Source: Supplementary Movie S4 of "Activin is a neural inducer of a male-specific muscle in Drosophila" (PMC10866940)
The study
Male flies have a pair of male-specific dorsal muscles, the muscle of Lawrence (MOL), in abdominal segment 5. Each is innervated by an identified motoneuron, the Mind neuron, which expresses the male-specific protein FruM. The authors ask how this neuron and muscle influence each other during pupal development.

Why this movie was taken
It shows the pair when the neuron is electrically silenced. fru-GAL4 drives Kir2.1-GFP, an inward rectifier potassium channel, with membrane mCD8::GFP. Green is GFP in fru-GAL4 cells, including the Mind neuron; magenta is mCherry driven by Mef2-LexA, marking muscles. Live confocal imaging of a pupa, frames 10 min apart, covering 32-48 h after puparium formation (APF), as printed. A 'MOL' label with an arrow appears in at least some frames. In the matching figure the midline is at the top. No scale bar is seen in the two frames checked. A companion movie shows the unsilenced control.

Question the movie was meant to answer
How do the Mind neuron's axon and the muscle cells it meets behave over this period when the neuron is silenced?

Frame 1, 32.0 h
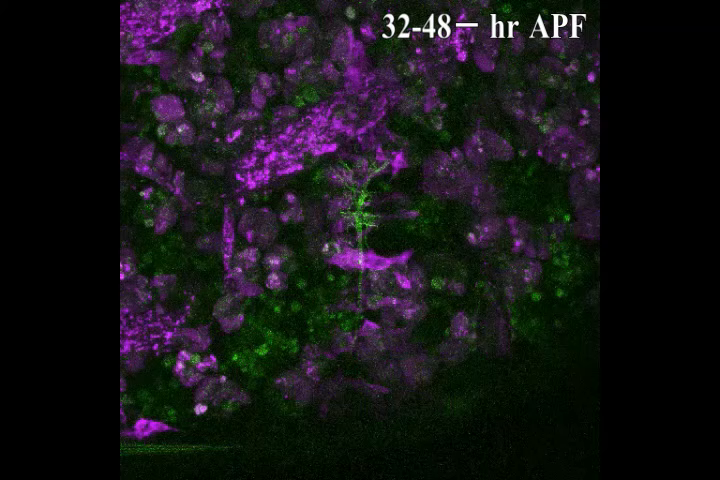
In male abdominal segment 5, the Mind motoneuron and the developing MOL are assembling a male-specific neuromuscular pair. Adult muscles grow as myoblasts fuse into myotubes, and earlier denervation work showed that the MOL needs its nerve to acquire its male-specific form, with FruM acting in the motoneuron. Here Kir2.1 should clamp the neuron near its resting potential, so the experiment asks whether axon and muscle can still find and shape each other without normal firing. GFP reports that the neuron expresses the transgenes, not that it is silent.

At 32 h the silenced Mind axon has already grown out toward the dorsal midline. Its thin shaft crosses a spindle-shaped, Mef2-positive cell, probably a young myotube, and then breaks into two tufts of fine side branches and a forked tip. These look like exploratory filopodia, and one tip branch reaches close to a small, bright muscle-lineage cell. Slender Mef2-positive cells lie across the axon's path, but no mature MOL fibre is recognisable yet. The broad, granular oblique band nearby is probably a larval muscle persisting through remodelling. The dimmer rounded bodies may be larval debris or cells that have engulfed it. One frame cannot show whether any contact is stable.

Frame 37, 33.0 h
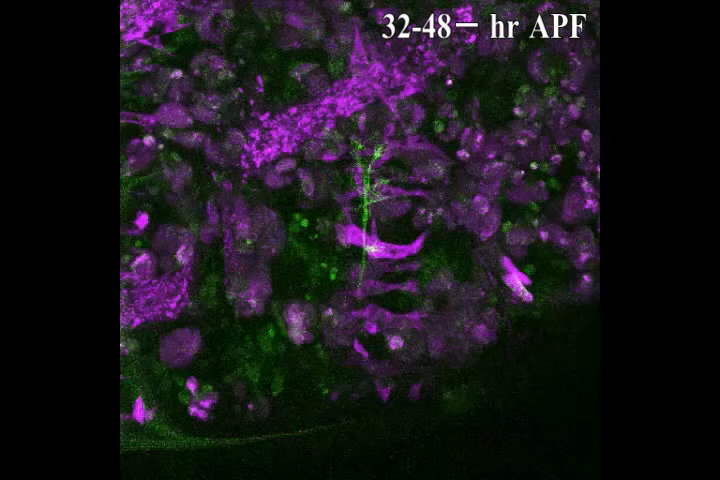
The silenced axon is remodelling its branches among the forming muscles rather than advancing: its tip stays about the same distance past the bright myotube it crosses. Its two tufts briefly spread into one dense brush by 32.2 h, then thin by 32.5 h into a two-pronged tip and a side tuft midway along the shaft. This suggests filopodia are tried and withdrawn, with a few kept. Such turnover is probably actin-driven and evidently continues despite Kir2.1 expression.

The side tuft now overlaps a slender Mef2-positive cell lying across the axon, and several branches run along it, so muscle contact may be stabilising them. The bright myotube bows, and small GFP-positive branches appear where the axon crosses it, possibly early contacts, but synapses cannot be inferred. More slender myotubes emerge in parallel on the lateral side, through elongation or a shift in focus. Small muscle-lineage cells near the tip change shape and position between frames, so the tip contact suggested at 32 h is not clearly stable.

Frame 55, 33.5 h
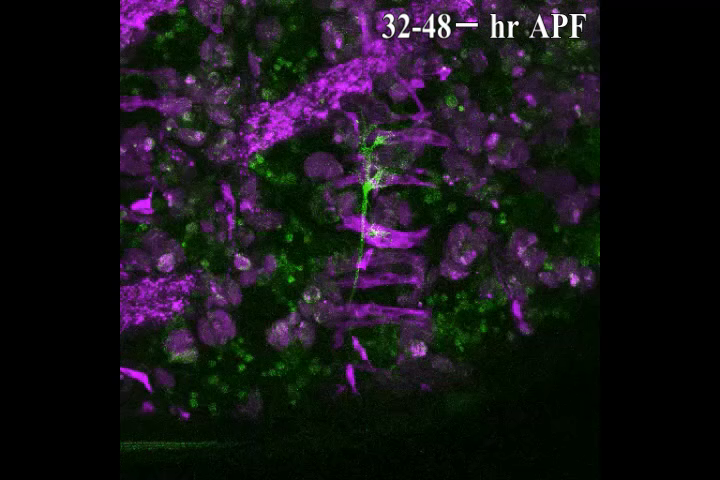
The silenced axon is now concentrating its branches where it crosses individual myotubes, as if muscle contact were selecting which filopodia persist. The long, loose side branches seen at 33.0 h have given way to a compact cluster on the slender myotube, and the shaft is thicker and brighter there, perhaps from membrane building up at a branch point. The small tuft on the bright myotube persists throughout, and one prong of the tip now lies along another Mef2-positive cell nearer the midline. Overlap cannot prove contact, and no synapse is identifiable. The other prong sends out a fine process toward the midline, but the arbor as a whole barely advances.

The muscles are becoming a ladder of parallel myotubes with roughly aligned ends, probably near attachment sites at the segment edges, although a focus shift may reveal some of them. The bright myotube loses its thin midline-directed spike and straightens, so its earlier bowing was temporary. None stands out as a MOL yet.

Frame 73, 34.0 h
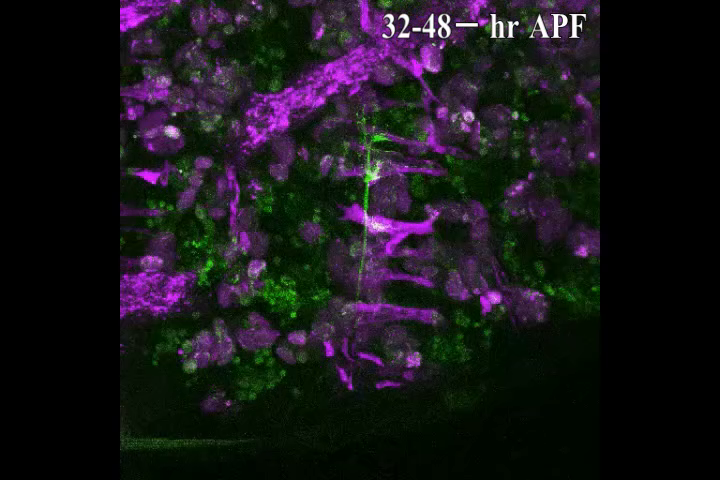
The silenced Mind axon is sorting its arbor into short side branches, each aligned with a myotube, rather than extending its territory. The loose forked tip resolves by 33.8 h into a thin midline-directed process and a branch leaving the shaft almost at a right angle along the muscle cell nearest the tip. By 34.0 h fine processes run further along that cell, while the leading process looks beaded and has gained little net length. The clusters on the next slender myotube and on the bright one stay put, supporting contact-dependent stabilisation, probably by adhesion. Kir2.1 expression has not prevented this selectivity, though only the control could show whether it is normal.

The bright myotube draws its ends into points, probably probing for attachment. The small muscle-lineage cell beside the axon spreads laterally beneath it, and by 34.0 h the two appear joined in a Y. This may be a myoblast or small myotube about to fuse, but overlap in depth could look the same. No MOL stands out by size.

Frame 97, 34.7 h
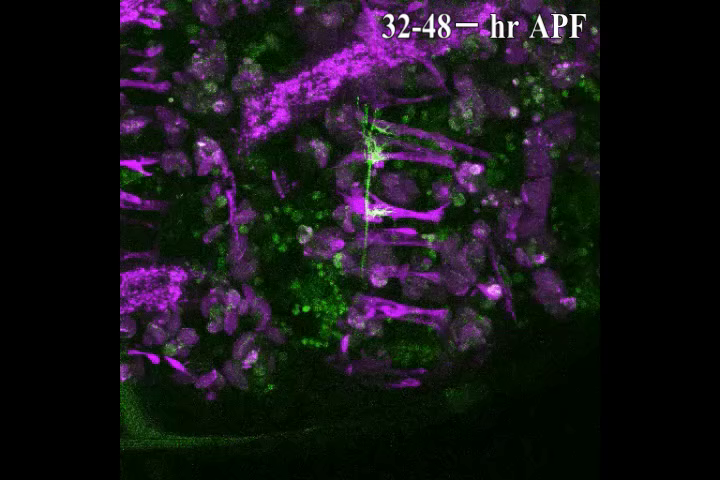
The silenced Mind axon is keeping its muscle contacts while continuing to rebuild the filopodia at each one, so what appears stable is the site rather than the individual branch. On the bright myotube, the side branches persist as a short brush aligned with the muscle. Nearer the midline, the compact branch on the outermost myotube loosens by 34.7 h into finer processes that almost meet those of the neighbouring cluster. Thin parallel processes still probe beyond them, but the arbor gains no clear length. Local adhesion probably holds these sites while actin-driven exploration continues despite Kir2.1 expression.

The two myotubes nearest the midline look longer and more continuous, consistent with growth, although a focus shift may contribute. The Y-shaped association on the bright myotube was transient: the small cell first lies along its edge, then by 34.7 h a separate spindle-shaped cell runs beside it. If this is the same cell, it aligned without fusing, which weakens the earlier fusion suggestion. No muscle is yet recognisable as a MOL by size.

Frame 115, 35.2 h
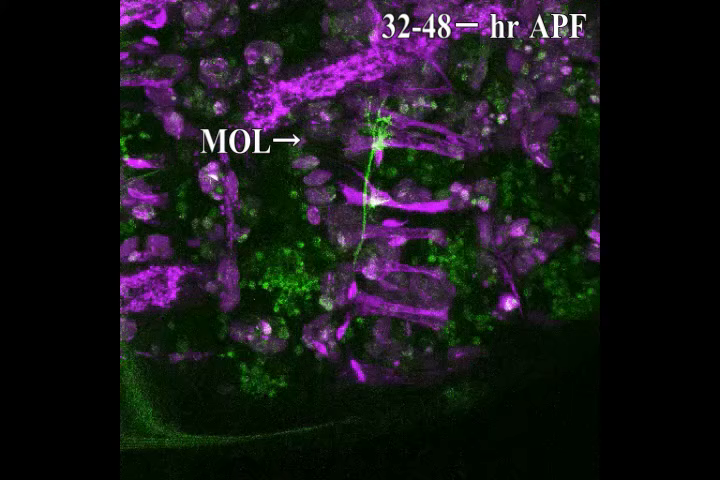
The silenced axon is consolidating onto its muscle targets. The MOL label now aligns with the myotube under its dense distal cluster, so this is the developing MOL, recognisable by position and innervation before size. The bright myotube that earlier notes followed is therefore probably a neighbour the axon also contacts.

The distal cluster holds its place on the MOL, while the thin processes beyond it shorten into a compact, ragged brush over the outermost myotube. On the bright myotube, the comb of branches has gathered into a small patch. Exploration continues, but closer to the muscle.

Muscle-lineage cells remain mobile. A small cell bulges from the bright myotube, stretches toward the next myotube laterally by 35.0 h, and by 35.2 h separate spindle cells lie in that gap, suggesting repeated contact without lasting fusion. Another spindle appears along the axon just lateral to the MOL, perhaps a myoblast drawn there. The two midline-most myotubes also look closer together, though tissue shift may contribute.

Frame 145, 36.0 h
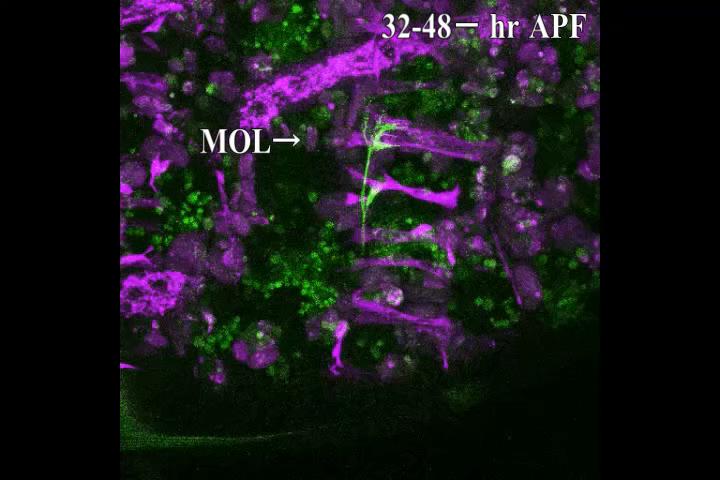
The silenced axon is now aligning its arbor with the MOL. Until 35.4 h the distal brush points toward the midline; from 35.6 h its branches tilt and fan out along the muscle, and by 36.0 h several run parallel to it. Only a thin, beaded process still reaches toward the midline, without clear gain. Growth along the muscle surface probably reflects adhesion, and it proceeds despite Kir2.1 expression.

The MOL itself may be assembling: the two strands under the brush, separated by a clear gap at 35.4 h, draw into one broader band by 36.0 h. This could be bundling or fusion of myotubes, though a focus shift could narrow the gap.

The neighbouring bright myotube arches toward the midline and flares at its far end, probably at an attachment site. Its GFP-positive contact stretches into an oblique branch following the displaced muscle, stronger evidence of physical attachment than overlap alone. The spindle cell just lateral to the MOL is no longer distinct from 35.6 h, so its fate is unclear.

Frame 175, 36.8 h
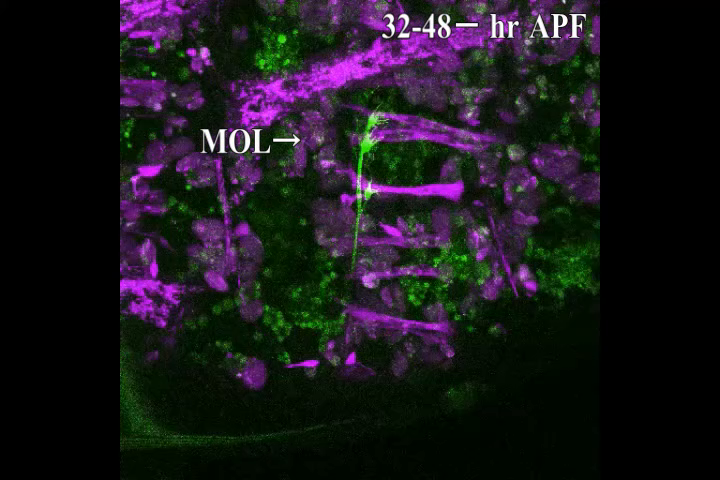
The silenced axon is pruning its exploratory process while strengthening its muscle-bound branches. The beaded process toward the midline breaks into dots from 36.1 h, fades through 36.6 h and is almost gone by 36.8 h, leaving only hair-fine tips. This fits withdrawal or fragmentation, though a focus change could hide part of it. Meanwhile the fan on the MOL condenses into two bright, claw-like tufts, one per muscle strand, on a thicker shaft. Membrane is probably being redirected to adherent sites, and Kir2.1 expression does not stop this.

The MOL strands are distinct again near the axon by 36.7 h and converge at their far end, so the broad band at 36.0 h was not complete fusion but more likely a bundle of myotubes.

The neighbouring bright myotube straightens, and its oblique axonal branch shortens into a compact tuft, following the muscle back and supporting real attachment. Near the midline, spindle-shaped muscle-lineage cells approach the axon tip from 36.1 h but are gone by 36.7 h, without visible incorporation.

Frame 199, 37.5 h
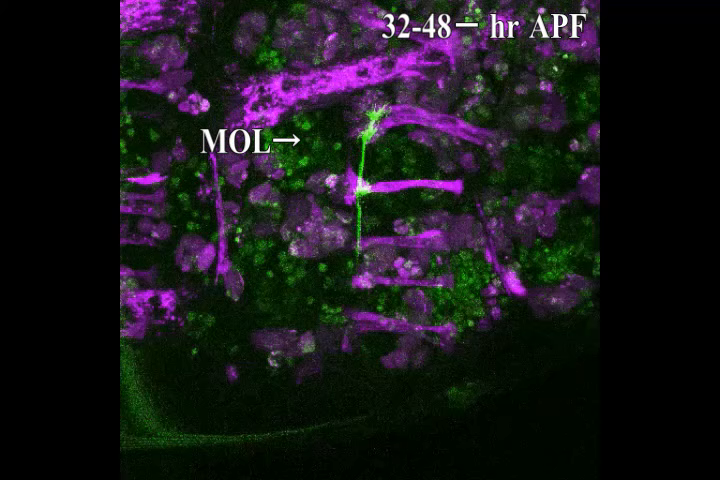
The silenced axon is holding its muscle contacts as compact terminals while the muscles move and remodel around them. On the MOL, the two claws draw into one elongated arbor by 37.1 h, bristle with short filopodia, then separate into two tufts again by 37.5 h. The long midline-directed process has not regrown, which supports real withdrawal. On the neighbouring bright myotube, the tuft merges with the shaft into a dense patch from 37.2 h, probably membrane gathering at an adherent site.

The MOL strands pack into a tighter bundle by 37.2 h, then arch toward the midline by 37.5 h, still distinct toward their far end. The arbor stays at their near end, but pull by the axon cannot be told from tissue movement.

Just lateral to the bright myotube, a spindle-shaped, Mef2-positive cell aligns with a thin myotube by 37.2 h and tilts off its far end at 37.4 h. At 37.5 h that end is thicker and brighter, so fusion is possible, though overlap could look the same.

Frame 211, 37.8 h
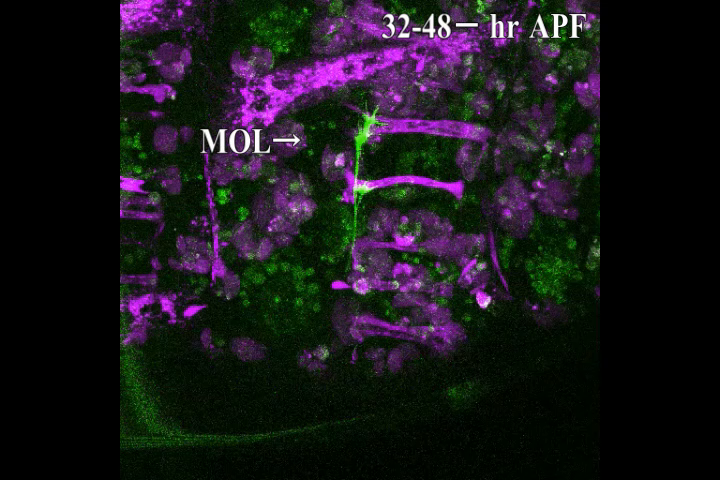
The silenced axon is consolidating its MOL contact into one continuous terminal and still sampling the muscle from it. The two tufts seen at 37.5 h join into a thick, elongated arbor by 37.7 h, with fine processes reaching onto the MOL's near end. By 37.8 h its short spikes point more toward the midline, but the arbor gains little territory. Filopodia therefore still turn over at a stable site despite Kir2.1 expression.

The MOL's arch relaxes, and its strands pack into a straighter, more uniform band with a blunt far end. This could be tighter bundling or early fusion, but earlier packing reversed. The neighbouring bright myotube bows toward the midline instead, so the two muscles are not simply drifting together. Its axonal patch fans into short branches along the muscle, keeping its hold.

The thin myotube lateral to it no longer has the thicker, brighter far end seen at 37.5 h, which weakens the fusion suggestion. Large rounded cells now overlie it, probably phagocytes.

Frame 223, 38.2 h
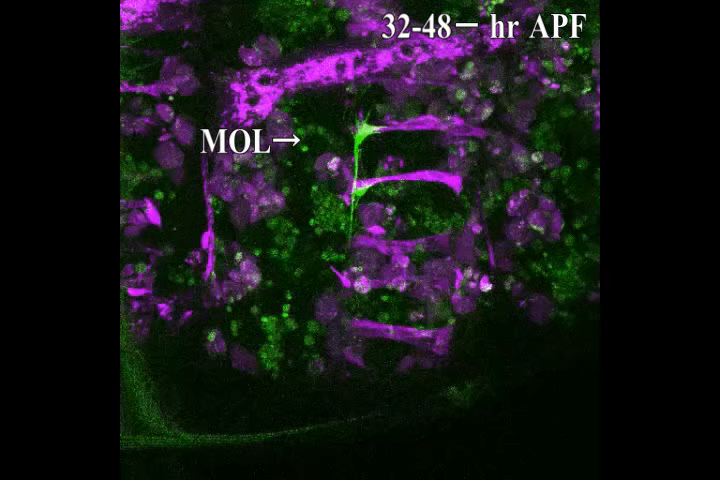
The silenced axon is reshaping its contacts from spiky, exploratory tufts into compact wedges that taper onto the muscles, while the MOL under it begins to thin. On the MOL, the elongated arbor becomes a triangular terminal by 38.0 h, its point running along the muscle. Its midline-directed spikes reduce to one beaded process, then to a few faint, hair-fine ones by 38.2 h. The patch on the neighbouring bright myotube becomes a similar wedge by then. Matching shapes at both sites suggest a shared process, probably adhesive spreading along muscle, perhaps with some tension, and Kir2.1 expression has not prevented it. Whether synapses are forming cannot be seen.

The MOL arches toward the midline around 38.0 h, then narrows beside the axon and frays into separate strands toward its far end by 38.2 h. Its width near the axon falls by about a third from 37.8 h, and the fraying argues against the early fusion considered then; it may be losing strands rather than packing them, although a focus shift may contribute. The neighbouring myotube straightens, then bows again while both its ends hold position, consistent with anchorage. The muscles therefore keep flexing between attached ends while the nerve stays on them.

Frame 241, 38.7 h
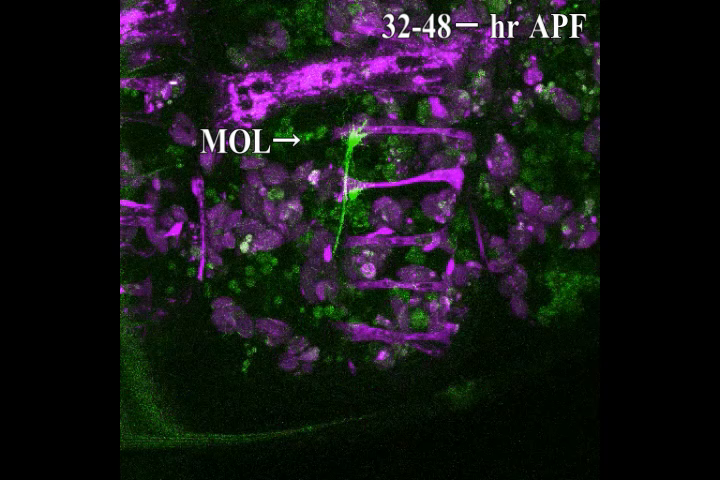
The MOL is losing bulk while the silenced axon still holds it. Its frayed strands draw into a narrow, smooth band by 38.5 h, less than half as wide as at 37.5 h. The mCherry summed across the muscle falls to about 40% of its earlier level, against about 70% in the neighbouring myotube, so tighter bundling alone is an unlikely explanation. Strands have probably thinned or been lost, although some could have left the imaged depth. At 38.7 h a faint Mef2-positive extension passes beyond the axon, perhaps the muscle's near end.

The axon returns to exploring from the MOL terminal, so the wedge seen at 38.2 h was a temporary state. The wedge first becomes blunter, then leans along the muscle by 38.5 h. By 38.7 h it has opened into a jagged claw, with short spikes and a thin, winding process toward the midline, probably actin-driven filopodia on an adherent base.

The neighbouring myotube straightens and its near end spreads into a small foot along the axon shaft, where mCherry and GFP overlap from 38.5 h. The muscle may therefore be extending its own contact along the nerve, or simply anchoring there. A small muscle-lineage cell reaches the shaft further laterally by 38.7 h.

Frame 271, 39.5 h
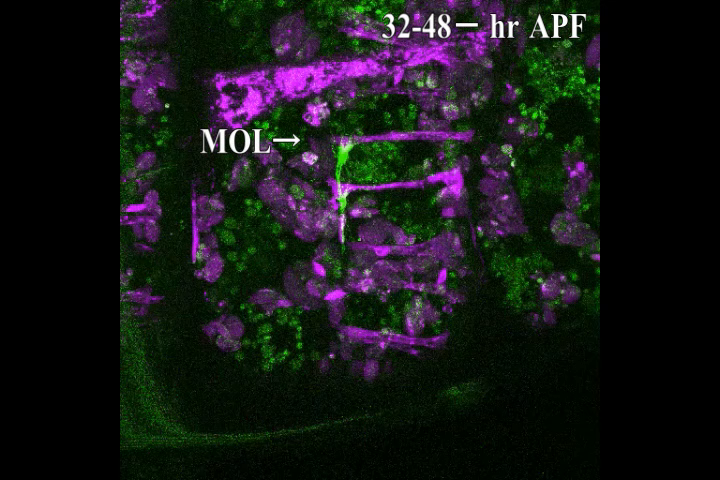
The silenced axon is losing its grip on both muscles as it pulls its exploratory processes in. On the MOL, the claw spreads into a short, spiky fan along the muscle at 38.8-38.9 h, but the winding midline process is lost by 39.1 h and the reach of processes along the muscle halves by 39.3 h. The body of the terminal slips back along the shaft: it lies about a fifth of the way from the MOL to the neighbouring myotube at 38.7 h and over a third by 39.5 h, when only short tips remain on the MOL's near end. The GFP patch on the neighbour moves the same way and by 39.2 h forms a swelling on the shaft just lateral to that muscle. Adhesion is probably weakening at both sites, although earlier compact phases were followed by renewed outgrowth. The MOL itself stays a narrow bundle.

The neighbouring myotube keeps its foot along the shaft throughout, so this association is persistent, though whether it is anchorage or signalling is unknown. A Mef2-positive cell also appears on the shaft just lateral to it by 39.4 h, and by 39.5 h mCherry lies along the axon as a thin streak. A myoblast is probably elongating along the nerve, although an extension of the muscle's foot could look the same. The small cell seen there at 38.7 h had moved off by 39.1 h, so it may not be the same one.

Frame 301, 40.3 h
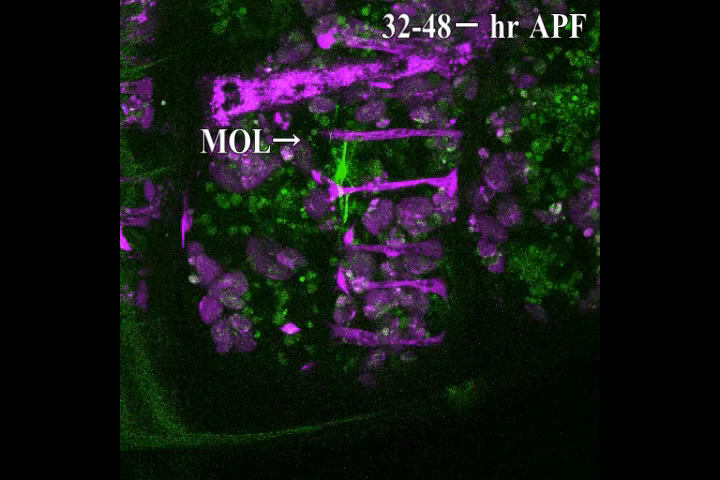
The silenced axon is giving up its broad hold on the MOL, the clearest weakening of this contact so far. Its wedge still caps the muscle's near end at 39.8 h, splits into several thin processes by 39.9 h, then draws into a spiky swelling between the MOL and the neighbouring myotube. By 40.3 h that swelling sits close to the neighbour, and one thin process, with faint beads beyond, still reaches the MOL. Membrane is probably being withdrawn as adhesion fails, although a focus shift could dim the distal part. Earlier contractions were followed by recovery, and without the control this cannot be blamed on silencing.

The MOL stays a straight, narrow bundle. Its neighbour's foot thickens and flares past the axon, suggesting firmer anchorage, while GFP lateral to it thins into fine parallel strands.

The Mef2-positive streak on the axon separates as a spindle beside it by 39.6 h, favouring a migrating myoblast over a foot extension. By 40.3 h, spindles touch the near ends of two lateral myotubes, possibly before fusion.

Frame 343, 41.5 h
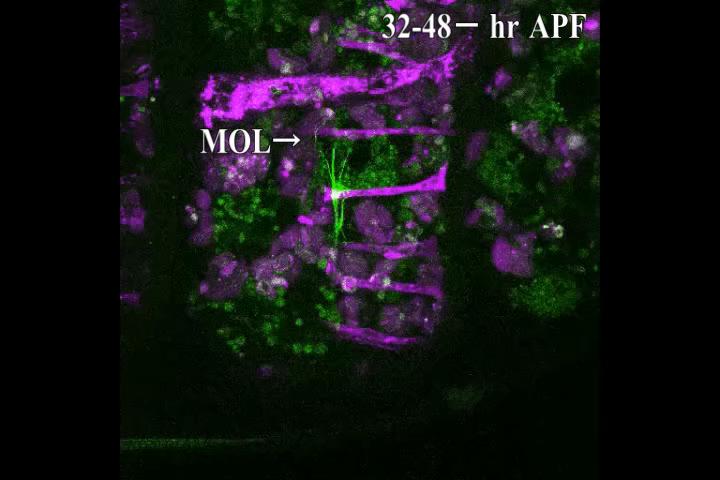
The silenced axon is completing the shift of its main terminal from the MOL to the neighbouring myotube. The swelling slides along the shaft until about 40.9 h, when it merges with that muscle's foot. It then spreads into a webbed triangle with a dense GFP-mCherry overlap, probably through membrane retraction and adhesion at the surviving site. The MOL is not abandoned: several thin processes fan from the new hub. By 41.5 h the thickest stops just short of the muscle, while a hair-fine one crosses its near end, so contact is now tenuous. Lateral to the hub, the axon resolves into parallel strands that reach toward the next myotube.

The MOL's near end thickens and tapers past the axon at 40.7-40.9 h, then thins again, leaving no lasting growth.

The spindle near the closest lateral myotube appears to move along the axon to the neighbour's foot, lying beside it at 40.7-40.9 h before becoming indistinct. This weakens the lateral fusion suggested at 40.3 h; fusion with the foot is possible but not shown.

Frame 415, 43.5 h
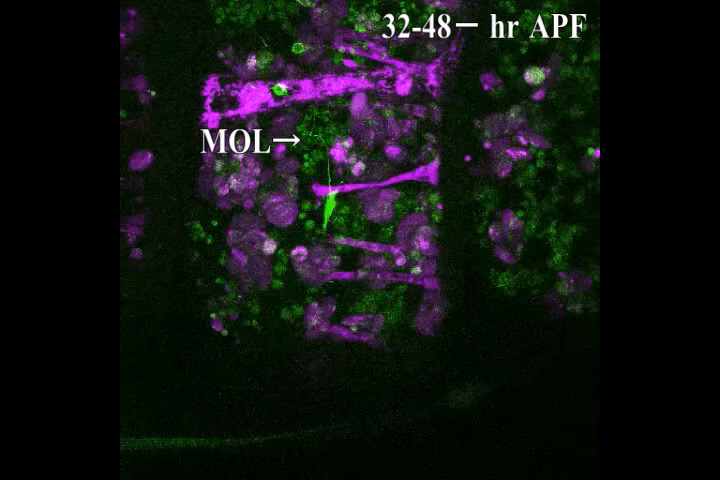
The developing MOL collapses within about half an hour, roughly an hour and a half after the silenced axon's main terminal slid off it. The fibre still spans the segment at 41.5 h. By 41.7 h its near end has come loose and it sags; by 41.8 h it has recoiled from both ends to about half its length; by 42.0 h only a compact, oval Mef2-positive body remains along its former course, followed by scattered bright globules. Recoil suggests the fibre was under tension and lost both attachments, and phagocytes are perhaps clearing the remains. A focus shift is unlikely, since the neighbouring myotube stays sharp. Losing the nerve may have cost the MOL its support, but the muscle had already thinned before the terminal left, so a failing muscle could instead have released the axon. The most lateral myotube also shortens by 43.5 h, so muscle trouble may not be confined to the MOL.

The axon outlives its target but keeps moving back. Its fan of processes reduces to one main thin branch by 41.8 h, which still enters the vacated territory and briefly forks or loops at 42.8-43.2 h, as if searching. The bulk of the terminal crosses the surviving neighbour's foot and merges with the strands lateral to it into a thick wedge, still attached there. A round GFP-positive cell also brightens on the larval muscle near the midline, probably another fru-GAL4 cell.

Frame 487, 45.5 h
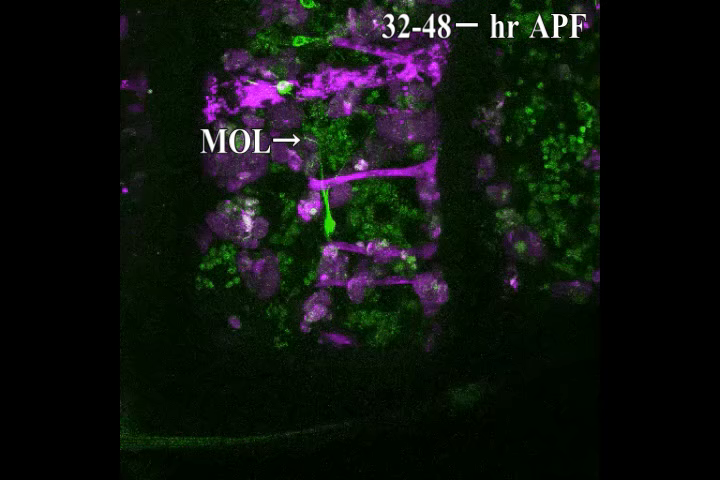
The silenced axon is now drawing back from the neighbouring myotube as well, so its retreat from the MOL looks like the first step of a stepwise withdrawal. The thick wedge at that muscle's foot slims by 44.5 h as its bulk slides laterally, back along the axon. By 45.5 h it is a rounded bulb near the next lateral myotube, joined to the foot by two thin strands. This resembles a retraction bulb, probably membrane flowing back as adhesion fails. The neighbour itself stays straight and intact, so the axon can withdraw without its target collapsing.

No MOL regrows. The axon's thin branch persists in the vacated territory, but from 44.5 h it curves away from where the fibre lay. Bright Mef2-positive globules cluster near the axon and shift between frames, probably muscle debris carried by phagocytes. The most lateral myotube shrinks to a short spindle by 44.2 h, and the broad presumed larval muscle becomes ragged by 45.5 h, so muscle loss extends beyond the MOL and need not all stem from silencing.

